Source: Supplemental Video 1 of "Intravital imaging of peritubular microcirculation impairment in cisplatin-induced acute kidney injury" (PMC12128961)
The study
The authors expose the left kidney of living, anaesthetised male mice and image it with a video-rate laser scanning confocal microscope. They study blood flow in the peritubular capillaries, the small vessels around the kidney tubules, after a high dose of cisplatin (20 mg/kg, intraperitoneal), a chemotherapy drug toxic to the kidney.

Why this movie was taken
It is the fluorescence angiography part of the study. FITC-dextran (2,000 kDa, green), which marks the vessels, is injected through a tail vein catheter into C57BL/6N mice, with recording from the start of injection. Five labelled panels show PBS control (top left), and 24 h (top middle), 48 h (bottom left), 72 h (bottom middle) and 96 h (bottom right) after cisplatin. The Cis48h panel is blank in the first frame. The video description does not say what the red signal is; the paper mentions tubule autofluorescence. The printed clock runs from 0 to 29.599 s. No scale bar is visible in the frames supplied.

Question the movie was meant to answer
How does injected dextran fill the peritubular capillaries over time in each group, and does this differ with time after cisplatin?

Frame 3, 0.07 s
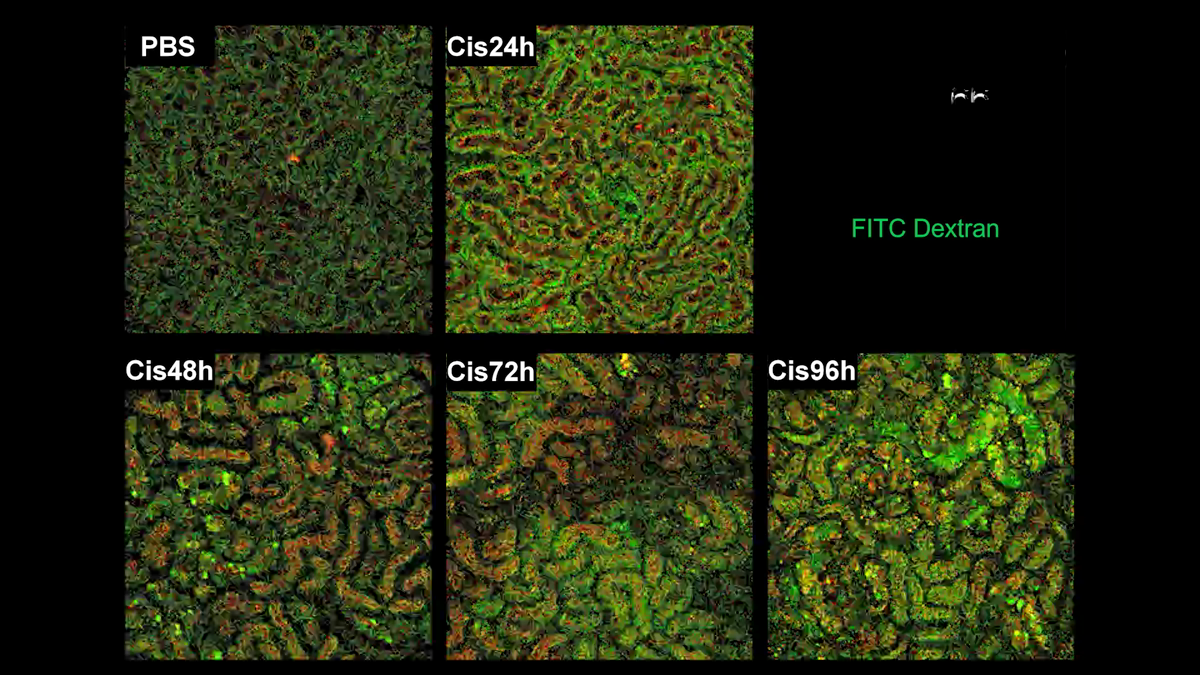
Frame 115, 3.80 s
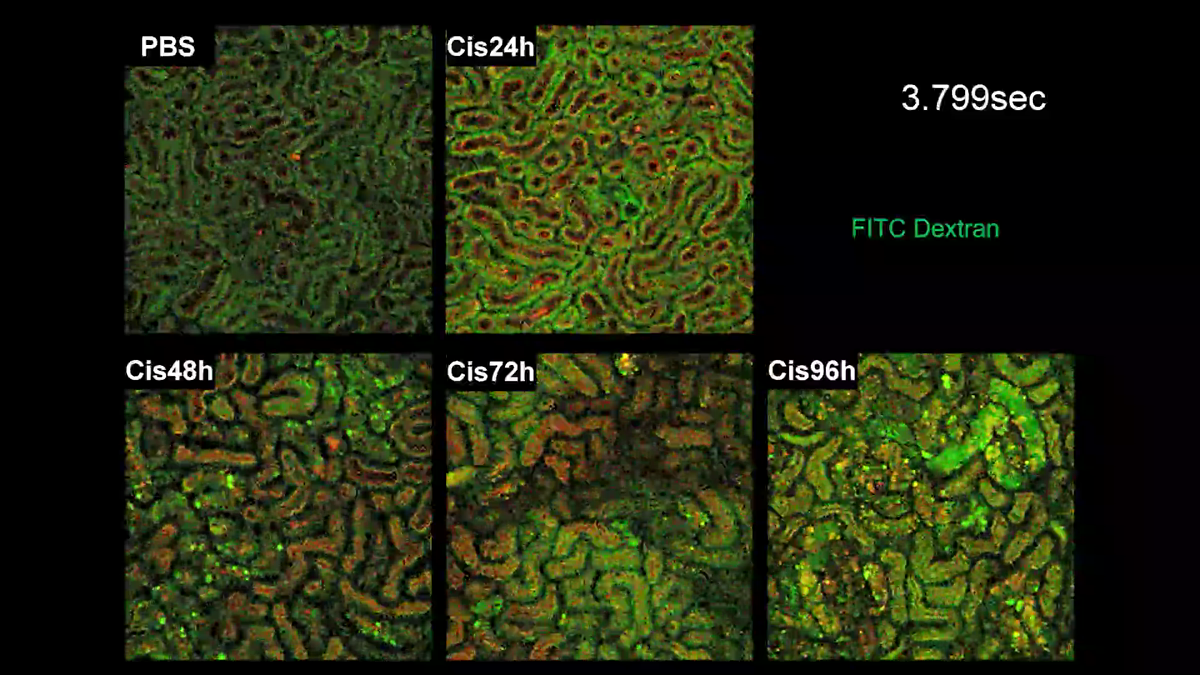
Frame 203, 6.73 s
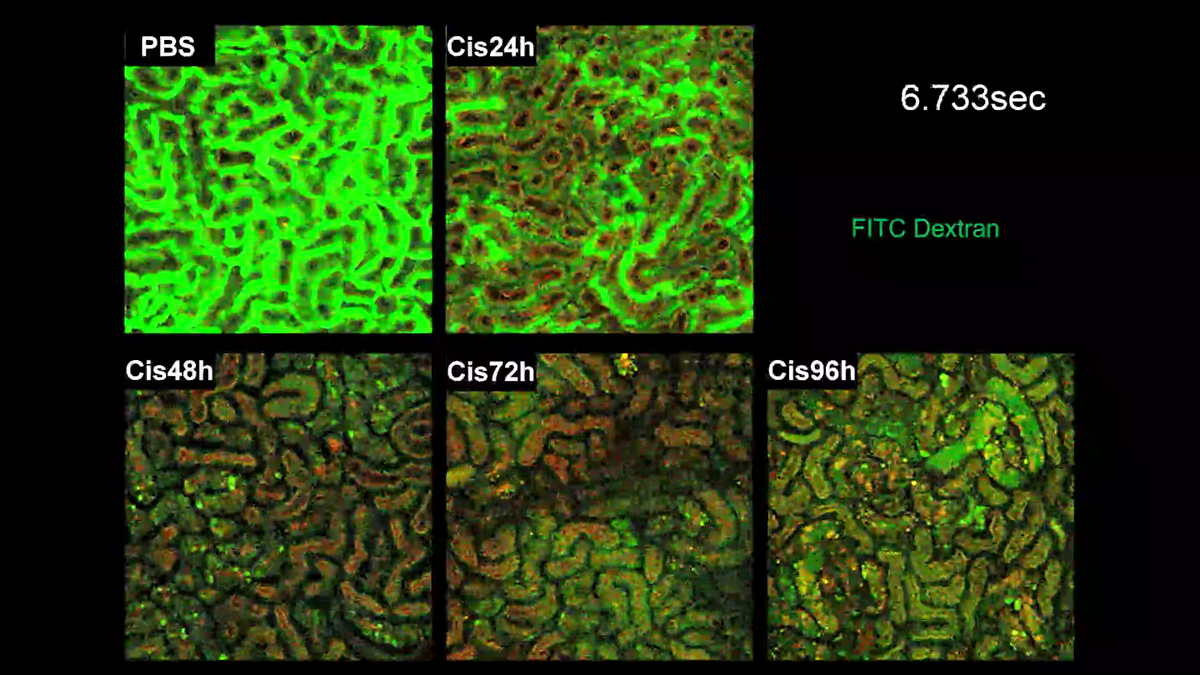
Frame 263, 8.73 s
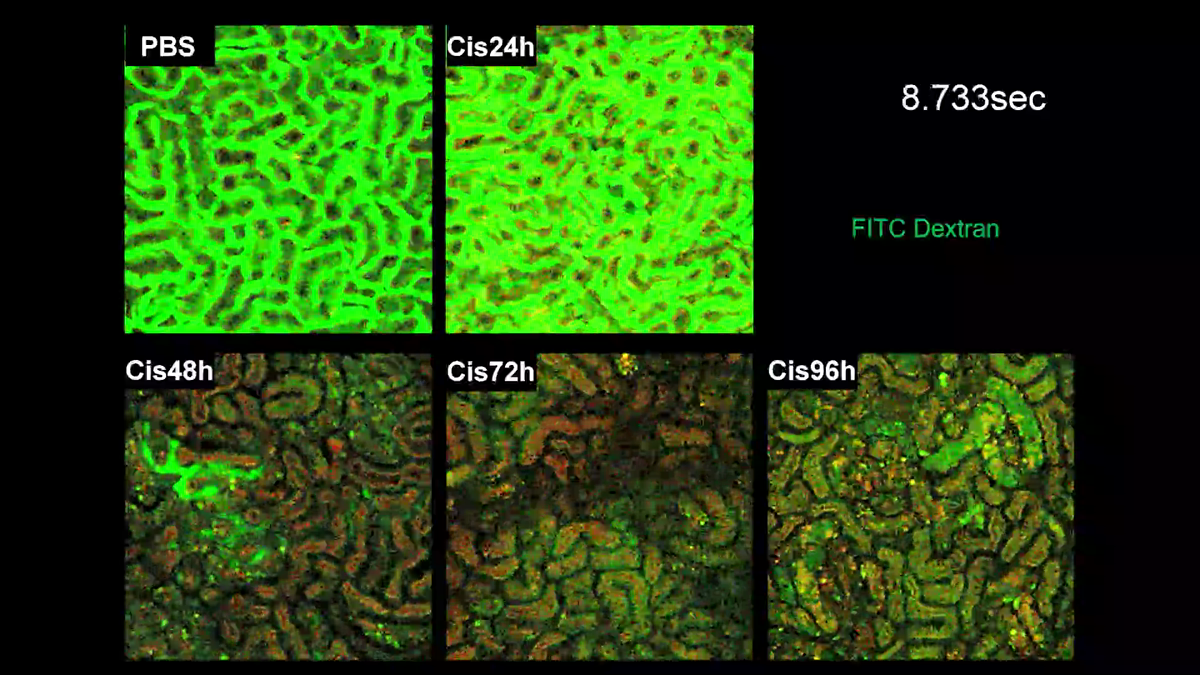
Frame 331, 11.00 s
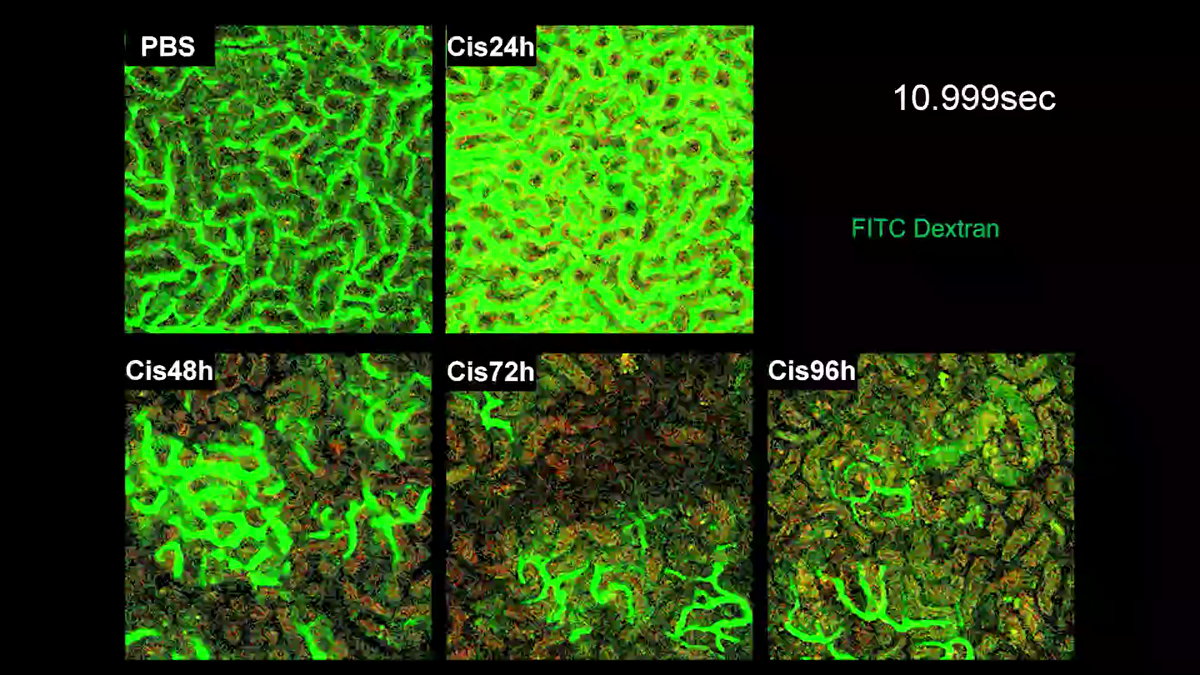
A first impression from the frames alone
Pre-dye tubule colour balance seems to predict which territories dextran will reach. Seen: before any vessel fills, the 72 h tubules in the future unserved band have a redder, dimmer signal, while tubules in the later well-filled mesh have a greener one. At 48 h the first island and the upper-right patch are relatively green and granular, and many redder, smoother tubules fill last, although some vessels beside redder tubules on the right fill by about 9-10 s. Established: oxidised flavins contribute green autofluorescence, and haemoglobin absorbs blue-green light more than red. Inference: the redder areas could be oxygen-poor epithelium with reduced flavins, or areas under stagnant red cells. If so, label-free colour would map perfusion failure before injection. Depth, field shading, tubule segment or residual dye in perfused areas could give the same pattern.

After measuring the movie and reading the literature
Tubule colour foretold blood supply in one kidney
In one mouse kidney field, 72 hours after cisplatin, areas that glowed less green before dye was injected were the ones the dye later failed to reach, but this colour rule was clear in only 1 of 7 cisplatin fields tested, and its cause is untested.

First, what is missing: no oxygen, flavin, red-cell, depth or segment measurement exists for this field, so the proposed cause is untested. The colour pattern is clear in only 1 of 7 cisplatin fields.

Peritubular capillaries feed the kidney tubules. The first reader saw that, before dye arrived, redder tubules seemed to lie where dye would not go, and suggested lack of oxygen had changed their natural glow.

In the one 72 h field the pattern is real. Across 144 tubule pieces the pre-dye green share correlates with later filling of surrounding capillaries at rho 0.72, and 0.64 with brightness and position held. It separates well-filled from other tubules with AUC 0.93, against 0.71 for brightness and 0.46 for granularity, and 7 of 7 hand-drawn zones rank in the same order for colour and filling. Unserved tubules lack green while red is nearly unchanged. The colour is steady before dye, has no peak in vessel lumens and does not match fixed shading.

But it is not mainly a property of the tubules. The gaps between them predict filling better (0.82), and tubule colour keeps only 0.21 once gap colour and position are held. The signal is better called a regional green deficit.

Nor is it general. At 48 h the first island is greener, but colour barely tracks arrival (-0.13, p 0.40), and green lower-left tubules fill late. At 96 h tubules show no relation and coarse tiles lean the other way. Video 2 shows a link in its PBS kidney but no clear one after cisplatin; Video 3 is borderline (0.23, p 0.06). Brightness in Video 5 has opposite signs at 72 and 96 h.

Reduced flavins would lower green, as hypoxia does in mouse brain. Blood absorption, overlying tissue, depth or glass pressure could too, and the dominance of the gaps favours these. The plane also moves after about 13.5 s, so only the first 13.3 s was used.

The source paper already reports that baseline autofluorescence marks served tubules as bright S2 segments, backed by filtered-dye timing and OAT1 labelling. Its Fig 1A displays the 72 h colour difference; I found no comment on it. What remains new is small: in this field the colour link holds in smooth and granular tubules alike (0.69, 0.73), so the paper's bright-and-granular sign does not explain it. Raw channels, depth stacks, several 72 h mice, a segment marker and an oxygen or NADH/flavin reading would decide.

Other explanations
1. Depth, tissue curvature, overlying layers or glass pressure (0.35). For: gap signal dominates; the band is partly dim and blurred (top-right red 67); the plane moves at about 13.5 s; a gap-ratio link to earlier arrival exists in PBS too (-0.36). Against: top-centre and left-mid have ordinary red (87, 88) but low green, while the well-served lower right is also dim in red (72) yet green; link holds with brightness and position held. Glass pressure could cause both poor flow and altered colour. Not testable without a depth stack.
2. Segment identity, the paper's rule (S2 bright and granular, served; S1 dim, unserved) (0.10 for this field). For: authors' 4 kDa dextran timing and OAT1. Against: granularity does not predict fill at 72 h (-0.10) and red is unrelated (0.00); the rule holds in smooth and granular halves alike (0.69, 0.73). No segment marker here, so a different S1/S2 hue is not excluded.
3. Earlier dye in served vessels (0.03). Against: pre-dye green in later-filled gaps falls steadily away from the tubule (74, 61, 51, 40), no lumen peak. For: at each distance green is still higher there than in unfilled gaps (59, 47, 38, 30).
4. Chance alignment of two smooth maps (0.02). The within-field arrival null argues against it, but this field was picked because it looked striking.

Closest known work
Nearest opened: PMC12128961 (source). Same mice and same idea that baseline autofluorescence marks served tubules; it uses brightness, granularity and segment, not hue. PMC6125806 (opened): mouse cerebral cortex in vivo; low inspired oxygen lowers green flavoprotein signal except near arteries; same proposed physics, other organ, oxygen manipulated, no dye-arrival prediction. Abstract openings only: PMC11851710 (NADH/FAD lifetime in septic mouse kidney sections), PMC10733979 (review of optical redox imaging). What is left as new: a green-deficit map in one 72 h field that matches later dye failure regardless of tubule granularity. Seven searches found no kidney paper doing this; they cover titles and abstracts of open papers only.

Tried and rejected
Fixed illumination shading: not supported. Earlier dye in lumens: no lumen peak. Colour drift before dye: none of note. Brightness or granularity as the 72 h predictor: weaker. A signal specific to tubule cells: weak once gap colour is held (0.21). Generality: no clear tubule-colour relation to arrival at 24, 48, 96 h or in PBS; opposite lean in 96 h tiles (-0.55); PBS 3x3 tiles -0.63 with arrival, fading to -0.08 at 4x4. Gap ratio links to earlier arrival even in PBS (-0.36), 24 h (-0.26) and 48 h (-0.26). Video 2 PBS tubule ratio 0.35 with fill. Late 72 h frames dropped because the plane changes.

